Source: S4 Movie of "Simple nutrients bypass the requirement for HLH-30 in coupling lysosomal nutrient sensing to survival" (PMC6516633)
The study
The authors starve newly hatched C. elegans larvae, which arrest at the first larval stage (L1) without food, then give food back. They ask what HLH-30, the worm counterpart of the mammalian MiT/TFE transcription factors (such as TFEB), does in starvation and refeeding.

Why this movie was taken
It illustrates the refeeding assay in hlh-30(lf) worms, which carry the strong loss-of-function deletion tm1978. They hatched in a nutrient-free salt solution (M9), were starved for 33 hours as L1 larvae, then placed on agar dishes seeded with E. coli OP50 bacteria for 48 hours. Companion movies show wild-type worms and other stages of the assay. In the assay, a worm is scored alive if it moves spontaneously. Single panel, colour camera on a Leica M80 microscope with a 1.25x objective; no fluorescent marker. No clock or scale bar is visible in the frames supplied; the frame interval is not stated.

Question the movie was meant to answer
What is the state of these worms after 48 hours of refeeding, judged by spontaneous movement?

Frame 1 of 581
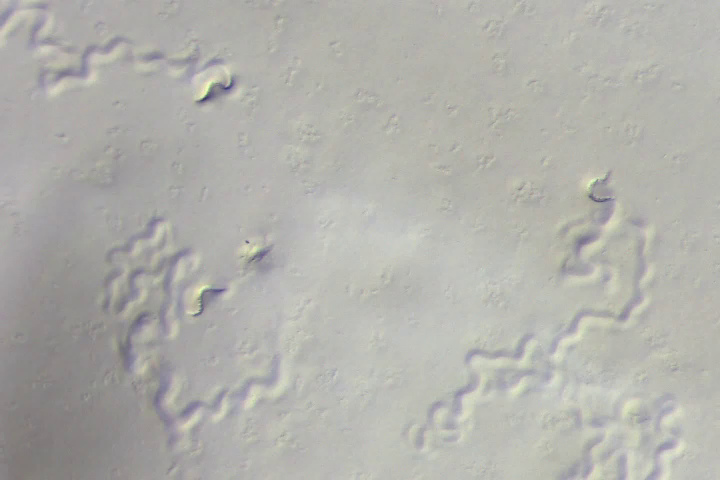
These are *C. elegans* larvae lacking HLH-30, two days after food was returned following 33 hours of starvation from hatching. A larva crawls by contracting dorsal and ventral body-wall muscles alternately under motor neuron control, so a bend travels along the body and pushes against the agar. The pharynx pumps in bacteria and the intestine absorbs them. In wild-type larvae, food normally restarts growth through insulin and TOR signalling, and about two days of feeding brings them close to adulthood. In fasted adults, HLH-30 enters nuclei and switches on autophagy and lipid-breakdown genes. Its action in the newly hatched fast is less settled: one study found an HLH-30 reporter mostly cytoplasmic in arrested wild-type L1s, yet few larvae carrying this same deletion survived even hours of that arrest (PMC7188304). The assay asks whether worms without it can still recover.

Three worms are evident, each sharply bent and lying at or near winding grooves pressed into the agar. Those grooves record earlier crawling, so the neuromuscular system probably worked for at least some time after plating. Each body spans only about one or two undulations of the nearby tracks. At the same magnification, companion movies show starved L1 larvae of about this length and refed wild-type adults several times longer, so these mutants have grown little or not at all. The bent postures could belong to living, paused or dead animals. One frame cannot separate these, so spontaneous movement in later frames must decide.

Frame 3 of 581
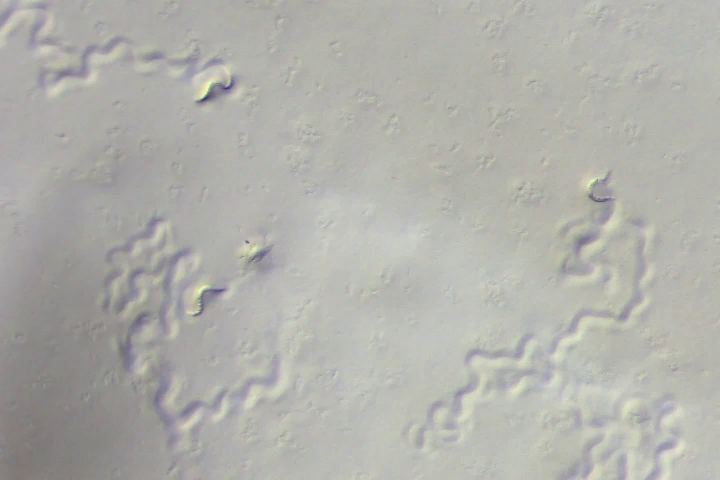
None of the three larvae moved over these frames: each keeps the same bends, head-to-tail orientation and place beside its track, so no body-wall muscle contraction large enough to shift the body occurred. A crawling larva needs roughly a second or more to pass one bend along its body, and only two frame steps have elapsed at an unstated interval, so this stillness may simply be too brief to mean anything.

The fixed postures fit death, but they also fit a live worm pausing. Well-fed worms dwell on bacteria, and lethargus before a moult or weakness from depleted reserves could also silence locomotion. Pharyngeal pumping, which could reveal life in a still worm, is not resolved here. The assay's verdict therefore stays open, and what will count is whether any larva starts a bend on its own during the many frames that remain.

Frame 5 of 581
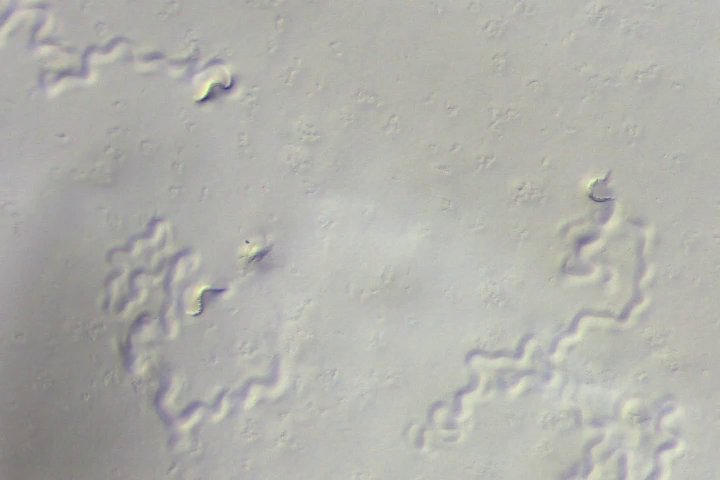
The three larvae again stayed still: each holds the same bends in the same place through all three frames, and neither the head nor the tail tip swings. Their body-wall muscles therefore produced no visible spontaneous movement. Only two more frame steps have passed, so this adds little weight to death over a pause.

The larva beside the tangled tracks has a finely notched outline along one side of its bent body. This is not a sign of dying tissue: living, moving wild-type L1 larvae in a companion movie show similar broken, beaded outlines, so the notching probably comes from how a thin body's edge is imaged. The two other larvae lie at or very near one end of a groove, so they probably crawled to where they now rest and stopped there. The grooves do not show when they stopped or whether they can start again.

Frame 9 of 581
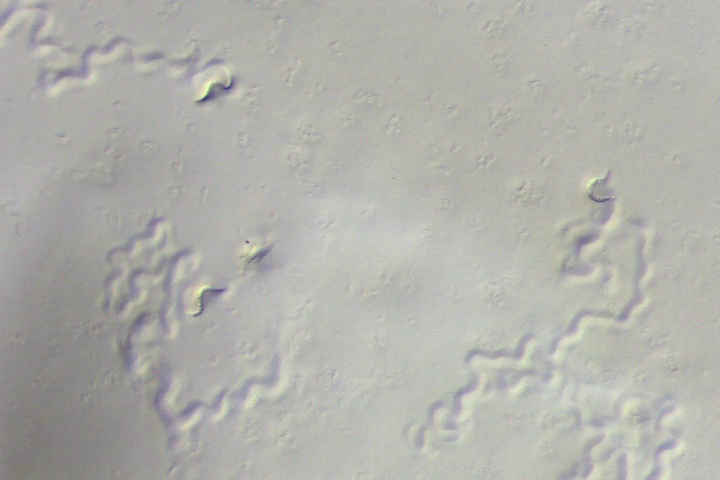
No larva made a spontaneous movement: all three keep the same bends and positions through these four frame steps, without even the small head swings that a feeding worm often makes while its midbody is still. The stillness now spans the first nine frames, but that is a small part of the movie and its duration is unknown, so a pause remains possible. In a companion movie of these mutants at the end of the fast, living larvae often shift little over so few frames.

The notched edge of the larva beside the tangled tracks keeps the same pattern, and the larva lying above its looping track has a similar beaded edge. Because living wild-type L1s look similarly beaded at this magnification, the beading favours neither death nor life. Loss of HLH-30 might leave cells unable to mobilise reserves through lysosomes during the fast, but these frames do not test that.

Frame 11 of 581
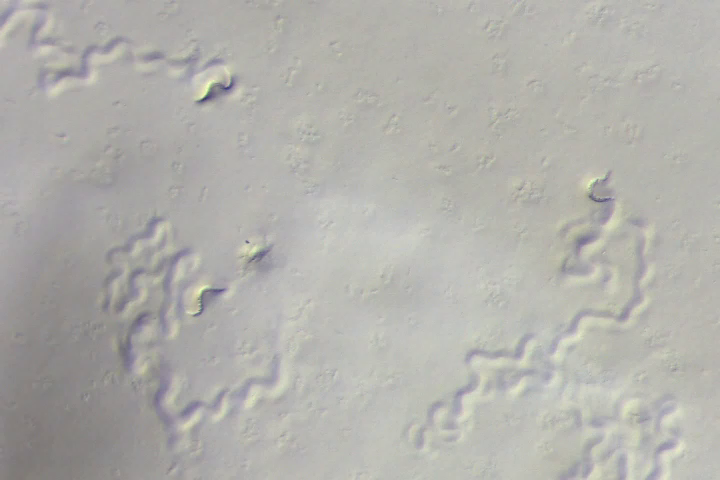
The three larvae remained motionless: each kept its bends, and neither end of any body shifted between frames 9 and 11, so no spontaneous movement can be scored. Two more frame steps of unknown length add little to the case for death.

All three animals being still together is somewhat more informative than any one of them. Worms crawl and pause largely independently, so chance pauses would be expected to end at different times, and if this shared stillness lasts, a common cause becomes more likely. That cause could be death or paralysis after a fast that cells without HLH-30 could not sustain, but this is a guess, and a shared quiescent state would look the same over so few frames. The unchanged notched edges do not help decide between these.

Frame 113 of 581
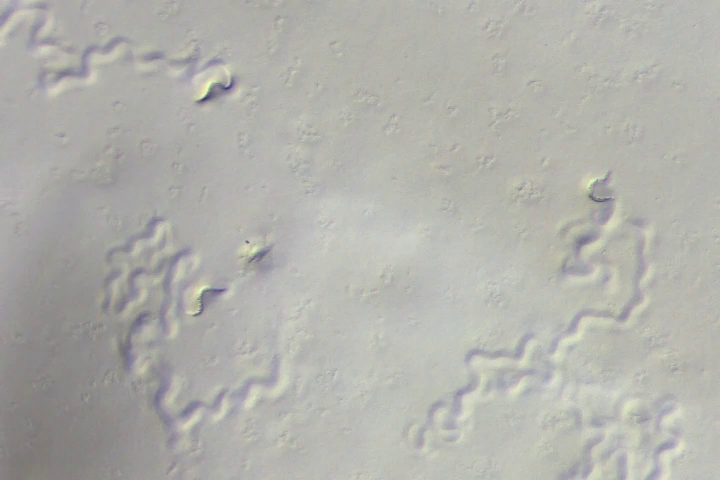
The three larvae still show no spontaneous movement after another hundred or so frames: each has the same bends, the same resting place and the same head and tail tips as at frame 11, and no new groove has been pressed into the agar. No frame in the interval shows a crawl, head swing or twitch in any of them. In a companion movie, mutants of this genotype filmed before refeeding all changed posture visibly within about a hundred frames, so this stillness is already unlike that of living larvae if both movies run at the same rate.

This strengthens the case for a lasting shared cause over chance pauses that happen to coincide. If the movie was taken at ordinary video rate, which is a guess, only a few seconds have passed, so deep quiescence or paralysis remains possible. The held bends need not mean active muscle, because the liquid film that presses a worm to agar can keep a limp or dead body in its last posture.

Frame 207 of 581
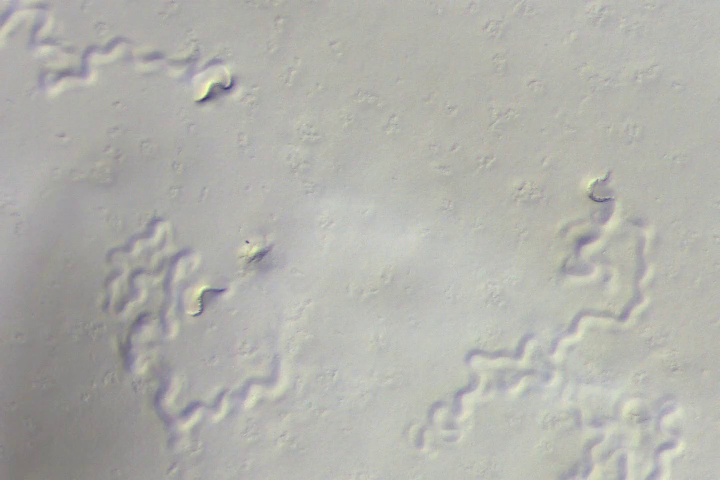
The three larvae remain without spontaneous movement more than a third of the way through the movie. Each holds the bends and resting place it had at frame 113, no new groove has formed, and no frame in between shows a head swing or body twitch. The motor circuit and body-wall muscles are therefore producing no visible locomotion, and none of the three would score as alive so far. The sharpest bend of the larva beside the tangled tracks does change very slightly and slowly, by less than about 1% of its body length, while its other end stays put. That is far smaller and slower than a muscle-driven bend, and could be passive settling or drying, or only a change in shading.

The undulations in the grooves near each larva stay similar in size along their length and fit its present small body, so the animals probably grew little between crawling and stopping. That would suit larvae that survived the fast well enough to move on the plate but failed to turn food into growth, perhaps because cells without HLH-30 had exhausted their reserves or could not restore lysosomal function. Movement alone cannot test that mechanism, and deep quiescence or paralysis is still not excluded.

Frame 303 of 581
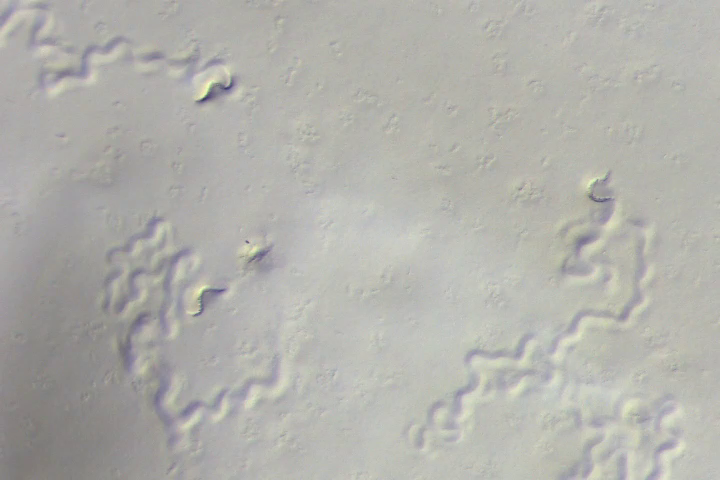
The three larvae still make no spontaneous movement past the movie's midpoint, so none would score as alive on what has been seen so far. Each keeps the bends, resting place and head and tail tips it had at frame 207. No frame in the interval shows a head swing or twitch, and the grooves have not lengthened.

The longer stillness weakens the idea of ordinary feeding pauses, because a dwelling worm usually keeps making small head movements as it feeds, and head movements are easily seen in living larvae of this size in the companion movies. Death, or failure of nerve and muscle after the fast, now looks more likely for all three. Lethargus would require these animals to be nearing a moult together, which fits poorly with their apparent lack of growth. Without a touch test or a known frame interval, deep quiescence cannot be ruled out.

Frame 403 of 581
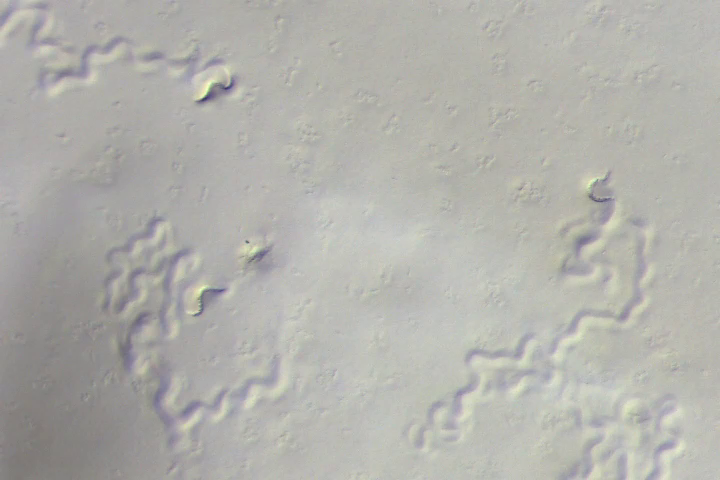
The three larvae still make no spontaneous movement about two-thirds of the way through the movie. Each keeps the bends, tips and resting place it had at frame 303, no frame in the interval shows a twitch, and no groove has lengthened, so none would yet score as alive. The larva at the end of the long, separate groove shows one very small change along one straight stretch of its body between about frames 360 and 390, equal to less than 1% of its body length, with no bend following it. Slight settling, drying or shading would explain this at least as well as a trace of muscle activity.

The continuing stillness adds modestly to the case for death or lasting neuromuscular failure, though deep quiescence remains possible. The bodies are not visibly collapsing or dissolving either, but tissue breakdown would probably be too slow to follow in a short recording.

Whether these larvae fed before stopping is also unclear. Only scattered granular clumps, possibly bacteria, lie around them, and a thin lawn could go unseen. Their stalled growth could therefore reflect poor feeding as well as failure to use food without HLH-30.

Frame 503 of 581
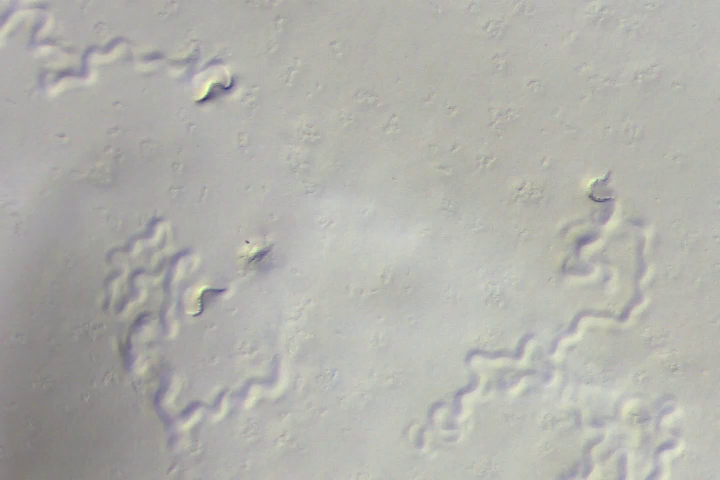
The three larvae still make no spontaneous movement with most of the movie gone. Each keeps the bends, tips and resting place it had at frame 403, no frame since then shows a head swing or twitch, and no groove has lengthened. By the assay's rule none would score as alive so far.

For the two larvae that lie at or very near the end of a groove, the tracks argue that motor neurons and body-wall muscle were working when they left the fast, so their loss of movement probably came after plating. The larva beside the tangle is not clearly joined to its track. A companion movie of the same genotype at the end of 33 hours of starvation supports this order of events, since all four larvae in view there still bend and shift. That would fit a delayed failure to recover on food, perhaps because cells without HLH-30 could not rebuild lysosomal function or reserves, but the frames cannot show this cause. A further tangle of grooves has no larva visible beside it, so one of these three, or another animal now out of view, made it. The field may therefore not represent every mutant on the plate.

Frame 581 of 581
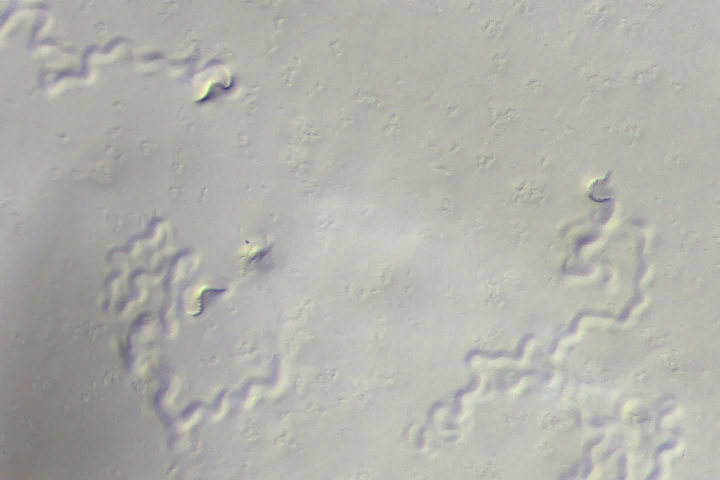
The three larvae reach the end of the movie without a visible spontaneous movement: each keeps the bends, head and tail tips and resting place it had at frame 503, and no groove has lengthened. No frame of the movie contains a crawl, head swing or twitch, so by the assay's rule none of these *hlh-30(lf)* worms would score as alive after 48 hours of refeeding.

Death, or lasting failure of nerve and muscle, is the likeliest reading, since all three stayed still throughout and remain about as long as larvae just out of the fast. Wild-type worms given the same starvation and refeeding appear in a companion movie as large, moving adults, so the treatment itself does not prevent recovery. Deep quiescence is not excluded without a touch test. The contrast points to the loss of HLH-30, but one field per genotype cannot prove that cause, which needs counts of many worms and rescue of the gene.

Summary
*hlh-30(lf)* larvae, starved for 33 hours from hatching and then fed for 48, showed no visible locomotion. A crawling larva passes alternating dorsal and ventral muscle contractions along its body, pressing a wave into the agar. In normal animals, refeeding restarts growth through insulin and TOR signalling, using a gut and lysosomes that came through the fast intact. HLH-30 supports starvation survival, and in fasted adults it switches on autophagy and lipid-breakdown genes. Where and when it acts in newly hatched, starved larvae is less settled (PMC7188304).

Three larvae kept the same bends, tips and resting places in every frame, and no groove lengthened. No larva as a whole shifted by more than about half a percent of its body length. In two of them, one short stretch of the body changed slowly by about 1% of body length or less, without a travelling bend. Passive settling, drying or shading could explain this. Older grooves show that larvae crawled here before filming. At the same magnification, the bodies are about as long as starved L1 larvae, and the refed wild-type and CeMM-rescued adults of the companion movies are at least several times longer, so these three grew little or not at all. The real duration is unknown because the frame interval is not stated.

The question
None of the three larvae moved spontaneously, so none would score as alive at 48 hours of refeeding. The movie answers this clearly for these animals at this magnification: every frame was compared, and none contains a visible crawl, head swing or twitch. Living *hlh-30(lf)* larvae filmed before refeeding all changed posture visibly within about a hundred frames. Wild-type worms after the same starvation and refeeding are large, moving adults.

The movie only partly establishes their underlying state. Death is the likeliest reading, but paralysis or deep quiescence would look the same without a touch test, and pharyngeal pumping is not resolved. The companion movies point to the loss of HLH-30, but one field per genotype does not prove that cause. That needs counts of many worms and rescue of the gene.

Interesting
1. Failure probably comes after food returns. All four *hlh-30(lf)* larvae in the companion movie still moved after 33 hours of starvation, and two larvae here lie at or near the ends of grooves. Mutants given the liquid medium CeMM for 15 hours before bacteria appear as large, moving adults, so the fast need not be irreversibly fatal. A guess is that mutants cannot extract nutrients from whole bacteria soon enough, while CeMM supplies them in soluble form. Refeeding on bacteria might also be harmful in itself. Continuous filming from plating, beside mutants moved to food-free agar and to CeMM, would test this.

2. Moving at the end of a fast and recovering from it may be different capacities. In another study, which counted larvae reaching L4 or adulthood on bacteria after starvation, few with this deletion recovered after 8 hours of fasting and none after 48 (PMC7188304). That count would miss larvae that still crawl but cannot grow. Scoring movement, feeding and growth in the same individuals would separate them.

3. All three larvae stopped sharply bent. Dying adult worms can undergo a transient, rigor-like muscle contraction that shortens the body (PMC5863043). The bends could reflect such rigor, residual life, or simply the last crawling posture held by surface film. My confidence is low. Touch, a dead-cell dye and muscle calcium imaging would separate these.

4. Another tangle of grooves has no larva visible beside it. A more vigorous sibling may have left, so individuals sharing the same genotype may differ in reserves. This is speculative, since one of the three could have made it. Tracking individual larvae across the whole plate, with lipid measured before refeeding, would test it.

